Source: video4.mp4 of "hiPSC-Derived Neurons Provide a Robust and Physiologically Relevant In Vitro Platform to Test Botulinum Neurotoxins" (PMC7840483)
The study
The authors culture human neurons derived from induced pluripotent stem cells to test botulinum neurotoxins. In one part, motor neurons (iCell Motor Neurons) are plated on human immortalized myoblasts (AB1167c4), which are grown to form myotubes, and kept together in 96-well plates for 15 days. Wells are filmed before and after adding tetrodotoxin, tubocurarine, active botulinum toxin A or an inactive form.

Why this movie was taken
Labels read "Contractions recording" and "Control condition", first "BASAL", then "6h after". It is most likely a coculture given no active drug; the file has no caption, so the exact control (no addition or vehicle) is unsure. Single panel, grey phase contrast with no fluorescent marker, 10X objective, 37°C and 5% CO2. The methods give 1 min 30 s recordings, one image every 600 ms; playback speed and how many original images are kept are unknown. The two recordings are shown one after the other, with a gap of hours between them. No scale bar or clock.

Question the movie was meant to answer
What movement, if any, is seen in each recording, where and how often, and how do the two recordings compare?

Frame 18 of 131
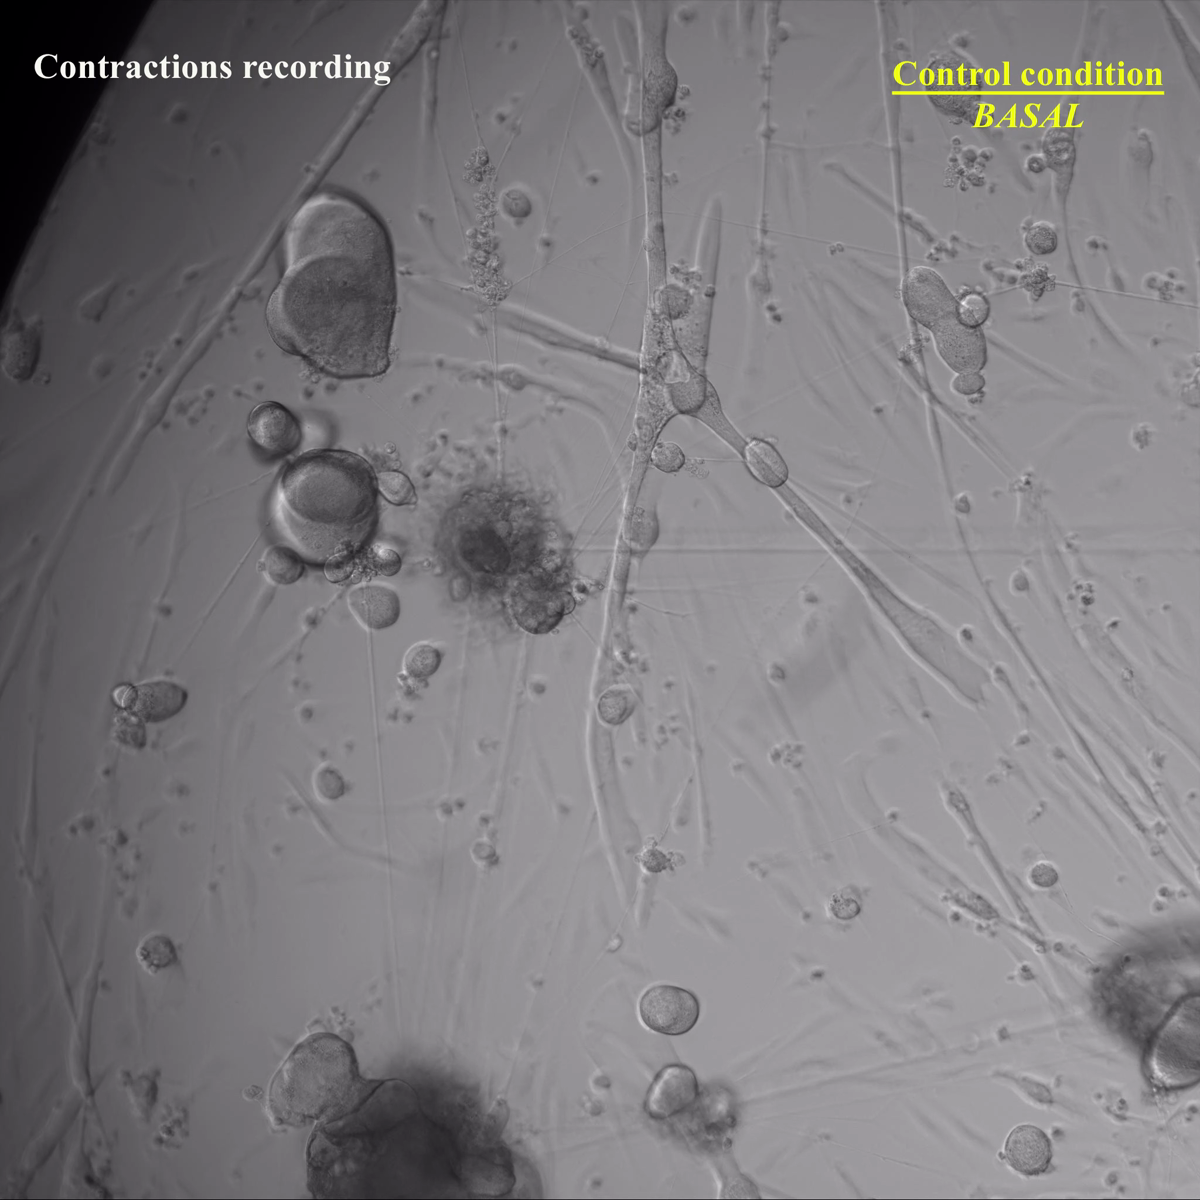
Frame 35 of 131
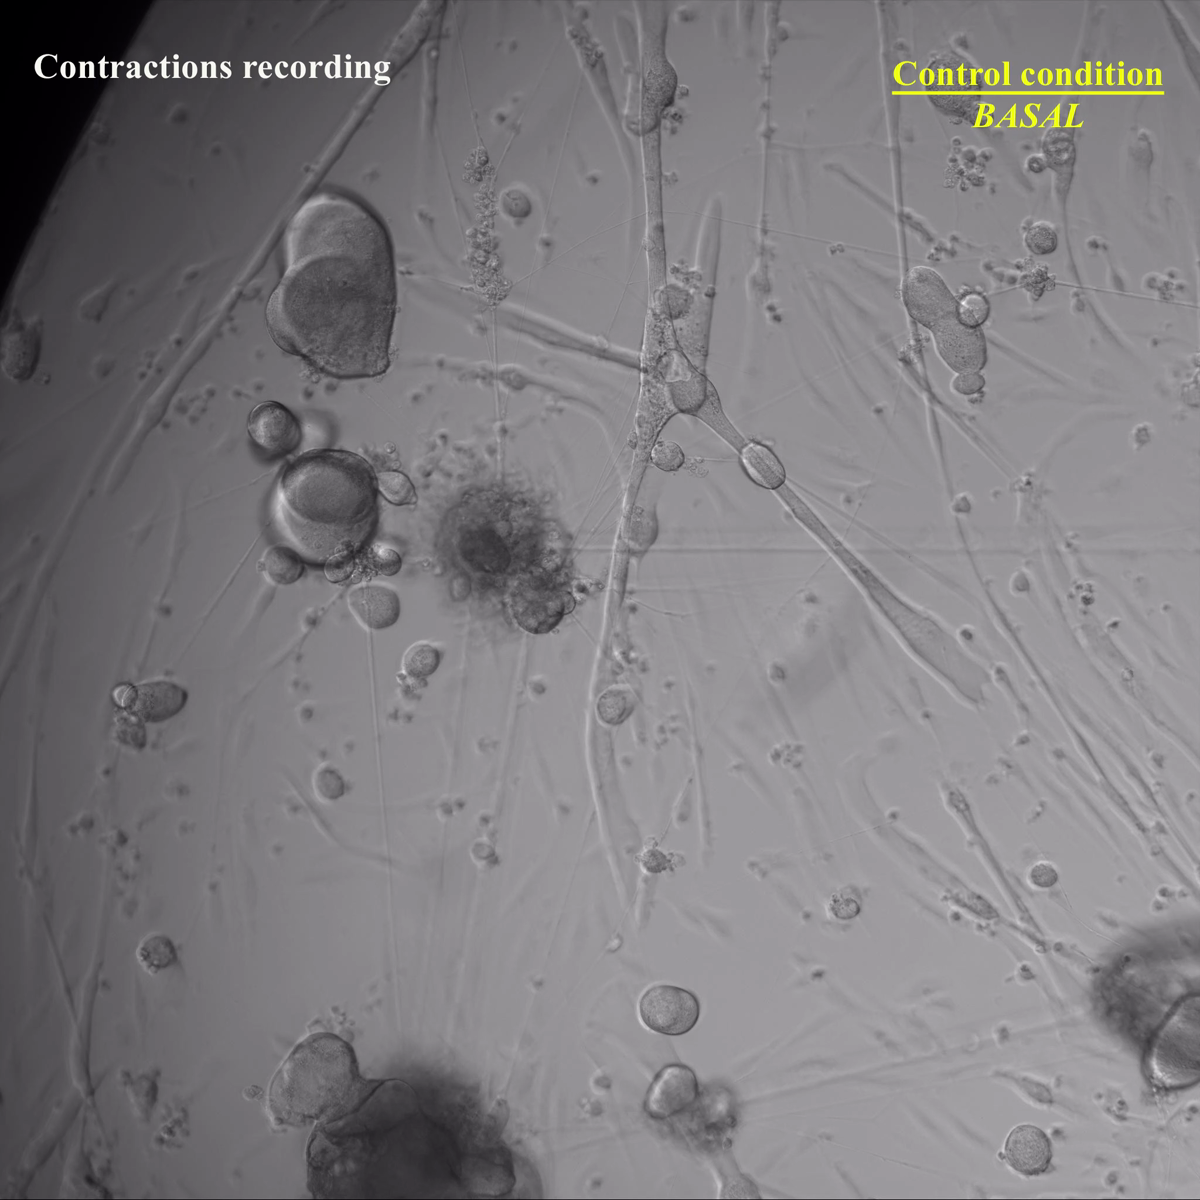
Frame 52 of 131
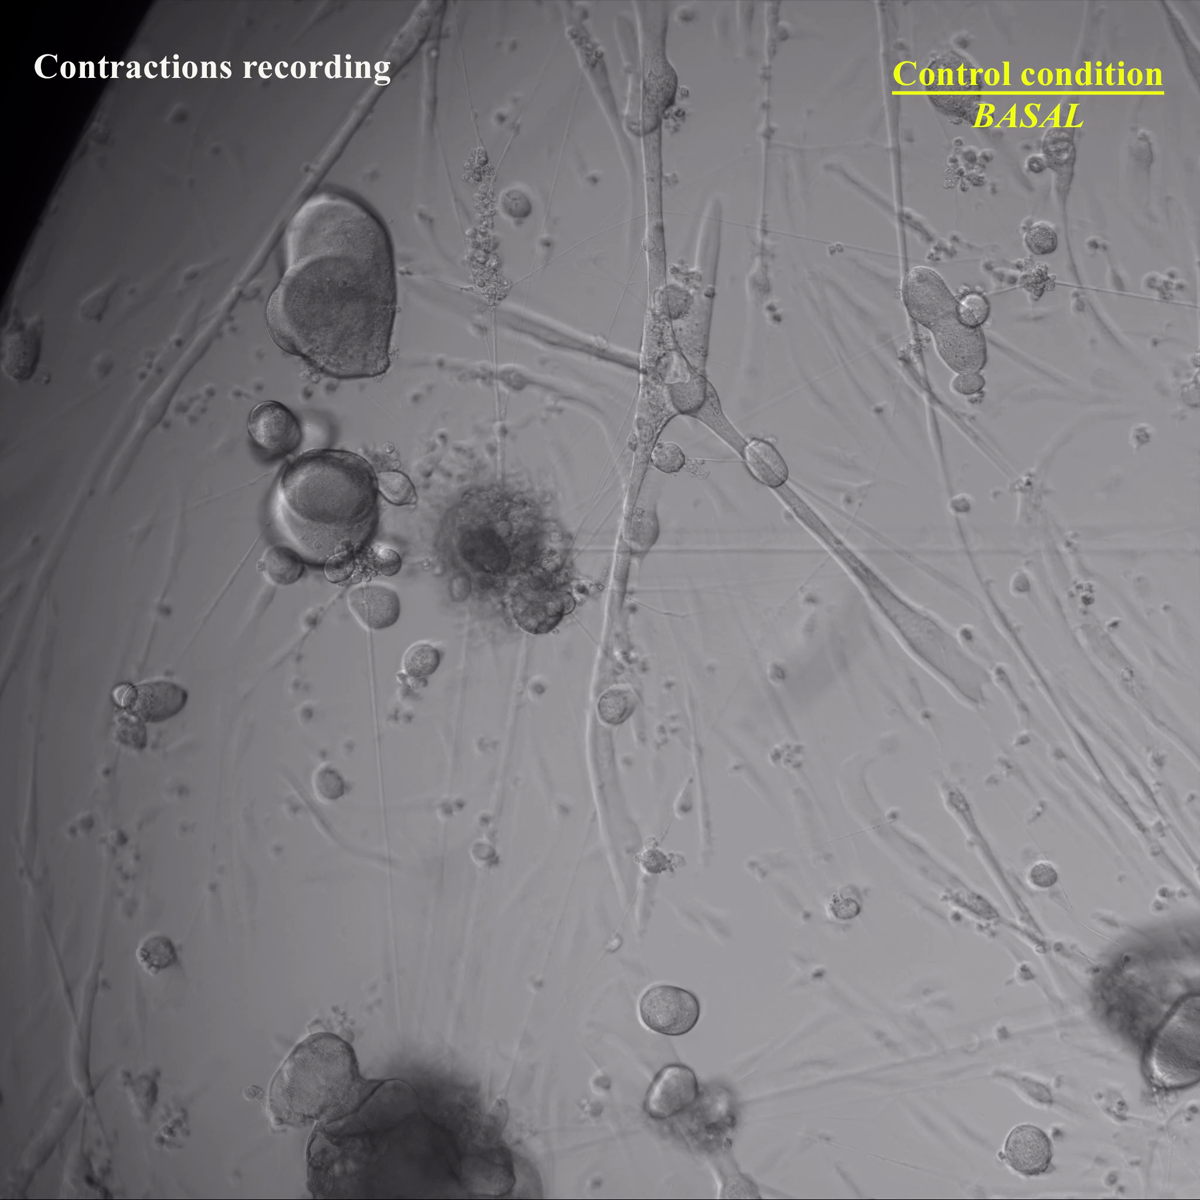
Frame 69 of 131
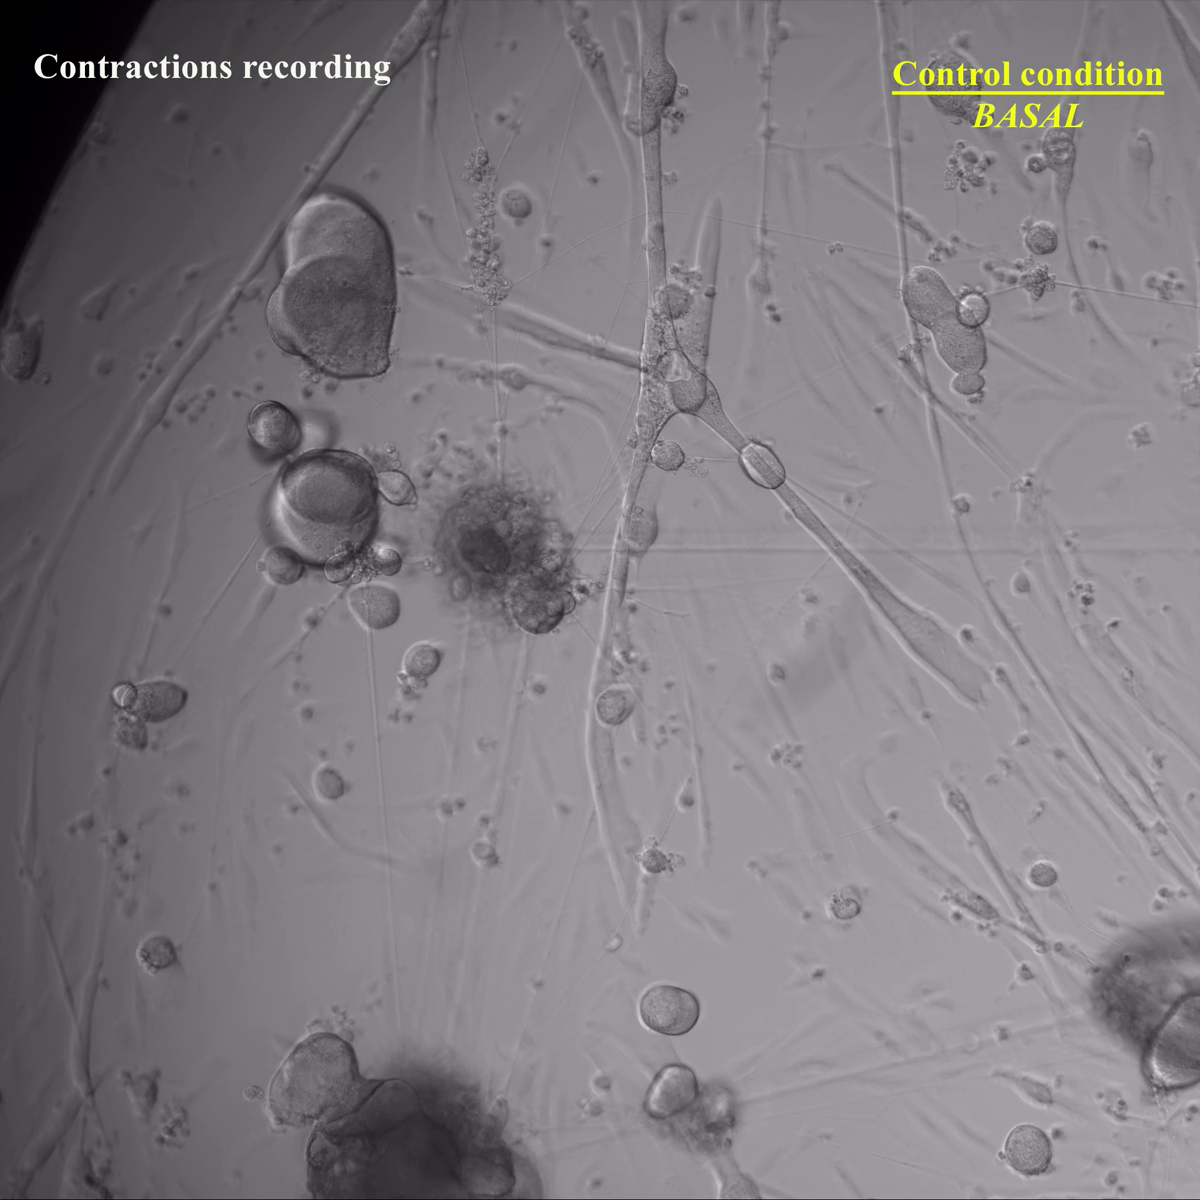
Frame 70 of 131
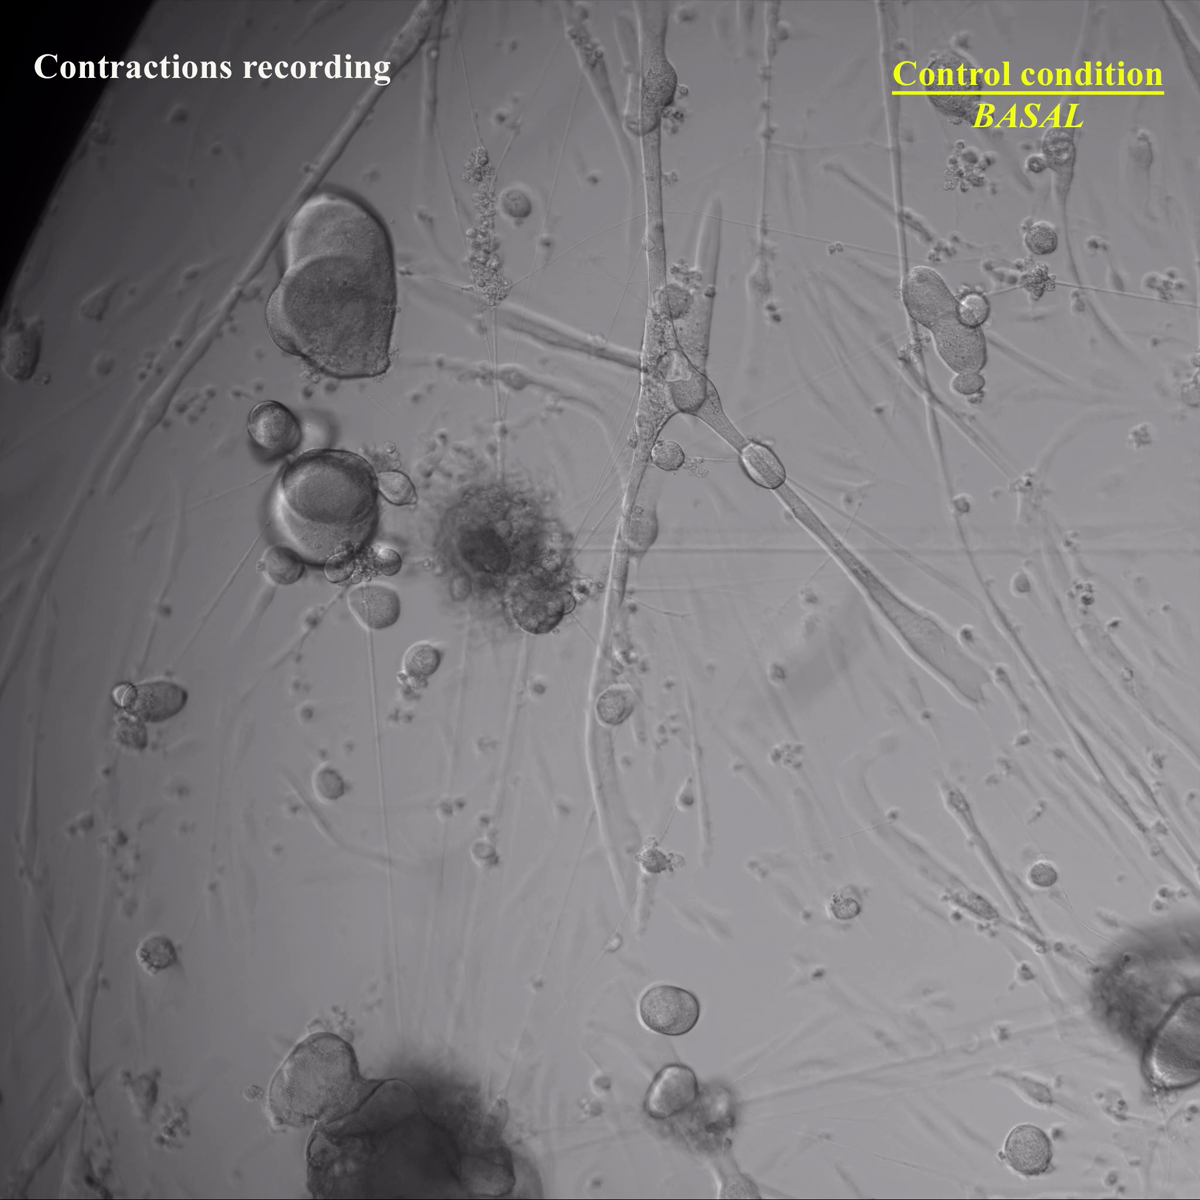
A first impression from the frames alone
The net pull on the junction reverses between the two recordings. Seen, from the earlier notes: baseline pulls draw the junction toward the lower arm, while 6 h twitches draw it toward the arm on the opposite side. Each direction repeats across many events within its recording. A simple maintained or lost score would miss this. Inference: the site of activation, the anchorage or the stiffness of the arms has changed.

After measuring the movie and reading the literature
A muscle junction's twitch direction flips in hours
In one untreated nerve-muscle culture, all 8 twitches counted at first pulled a branch point in a muscle fibre network one way, and all 10 counted six hours later pulled it the opposite way, in a network that had visibly rearranged in between.

What cannot be tested comes first. There is one network in one well, no calcium or force signal, and nothing filmed between the two recordings. The cause of what follows is inference.

The movie joins two recordings of an untreated coculture of human motor neurons and myotubes. A branched myotube has a junction where an upper, a lower, a left and a right arm meet. Tracked against neighbours that do not move, the junction is drawn down toward the lower arm in 8 of 8 contractions at baseline, by 0.5 to 1.2 pixels, and up toward the upper arm in 10 of 10 contractions at 6 h, by 0.3 to 1.1 pixels. Quiet-frame noise is 0.04-0.07 pixel. Two patch sizes, a second landmark and optical flow agree. Ten other frames deviate the opposite way by 0.16-0.30 pixel, all below the event criterion and mostly before the first contraction. Drift cannot do this, and sampling different twitch phases would have mixed the signs.

The lower arm changes role. It shortens in 8 of 8 basal contractions and in 0 of 10 at 6 h, when it is stretched instead. Its anatomy also changed: a clump of neurons has moved on to it, the piece visible beneath is short and frayed, and the tip of the right arm has shifted. Remodelling of the network is therefore the preferred explanation, at about 75%. Two results limit it. I could not show that the upper arm pulls at 6 h, since its shortening depends on patch size (10 of 10 events or 3 of 10). And the far part of the upper arm already shortened in 8 of 8 basal events. The largest motions are sideways, so geometry contributes. A switch of innervation fits equally well mechanically but is not needed.

Replication is not possible here. The tubocurarine and botulinum movies contract only at baseline. There the video5 junction keeps one direction in 7 of 7 events, and the myotube monoculture shows none.

The source paper counts contractions with MUSCLEMOTION and plots percentages. It reports no direction. The software's authors say it lacks vector orientation. Vector tracking of myotubes exists, and contracting human myotubes are known to retract and release. What is left as new is one measured reversal in one network.

The practical point is modest: in this well, the same field six hours later was mechanically different without drug. Calcium imaging of every arm with continuous filming of several untreated wells would separate rewiring from remodelling.

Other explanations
1. Stage drift, focus change or alignment artefact: under 3%. Static neighbours move 0.07 px or less, and lower-arm length itself changes in opposite ways.

2. Sampling different phases of a biphasic twitch: about 3%. Random phase would mix signs, but they are 8/8 and 10/10; prolonged basal contractions (frames 14-18, 32-34) also stay downward.

3. The tracked junction at 6 h is not the same cytoplasmic junction: about 10%. The branch point is recognisable by its arms and neighbours, but its outline and attached cells differ and no frames link the two recordings.

4. A switch in which arm is innervated or excited, with anchorage unchanged: about 10%. Lower-arm strain (8/8 shortening, 0/10 later) fits it as well as it fits remodelling. The visible change in the lower arm makes it unnecessary. No calcium or endplate label exists.

5. Geometry: bowing or straightening of curved fibres projecting on to the junction. Probably a contributor, since the largest displacements are perpendicular to the arms. It overlaps with the preferred explanation.

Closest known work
NEAREST: PMC10427763 (opened), particle image velocimetry of single contracting myotubes, giving displacement vectors. Same: vector tracking of twitching myotubes. Differs: kinetics after optogenetic training; no repeat of the same branched network and no reversal in the passages read.

PMC5805275 (MUSCLEMOTION, opened): the source paper's analysis tool. Its authors state that it lacks vector orientation, so the scoring gap is already acknowledged.

PMC11047953 (opened): contracting human iPSC-derived myotubes retract and release from the surface over days to weeks. Same: anchorage changes. Differs: slower; no twitch direction.

PMC8647380 (opened): follow-up from the same group, same-myofibre recordings with MUSCLEMOTION and calcium; no direction in the passages read.

PMC7599749 (opened): nerve-muscle coculture, contraction frequency before and after drugs.

LEFT AS NEW: a measured reversal of twitch direction, with lower-arm strain changing sign, in one untreated branched network over 6 h. Eight searches found no such report; search covers titles and abstracts only.

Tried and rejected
Stage drift: rejected with static neighbours. Tracking-window error at the junction: rejected with two patch sizes, two landmarks and optical flow. Biphasic twitch sampling: rejected by uniform signs. Opposite-direction twitches within a recording: searched for; only ten sub-threshold frames of 0.16-0.30 px. Identifying the upper arm as the puller at 6 h: failed, because the answer depends on patch size (10/10 against 3/10 events). Replication in video5 and video6: not possible, contractions stop at 6 h. The 6 h part of video5 has a vertical jitter of about 0.3 px at several sites, read as stage jitter; it crosses the 0.4 px threshold once or twice at two sites.

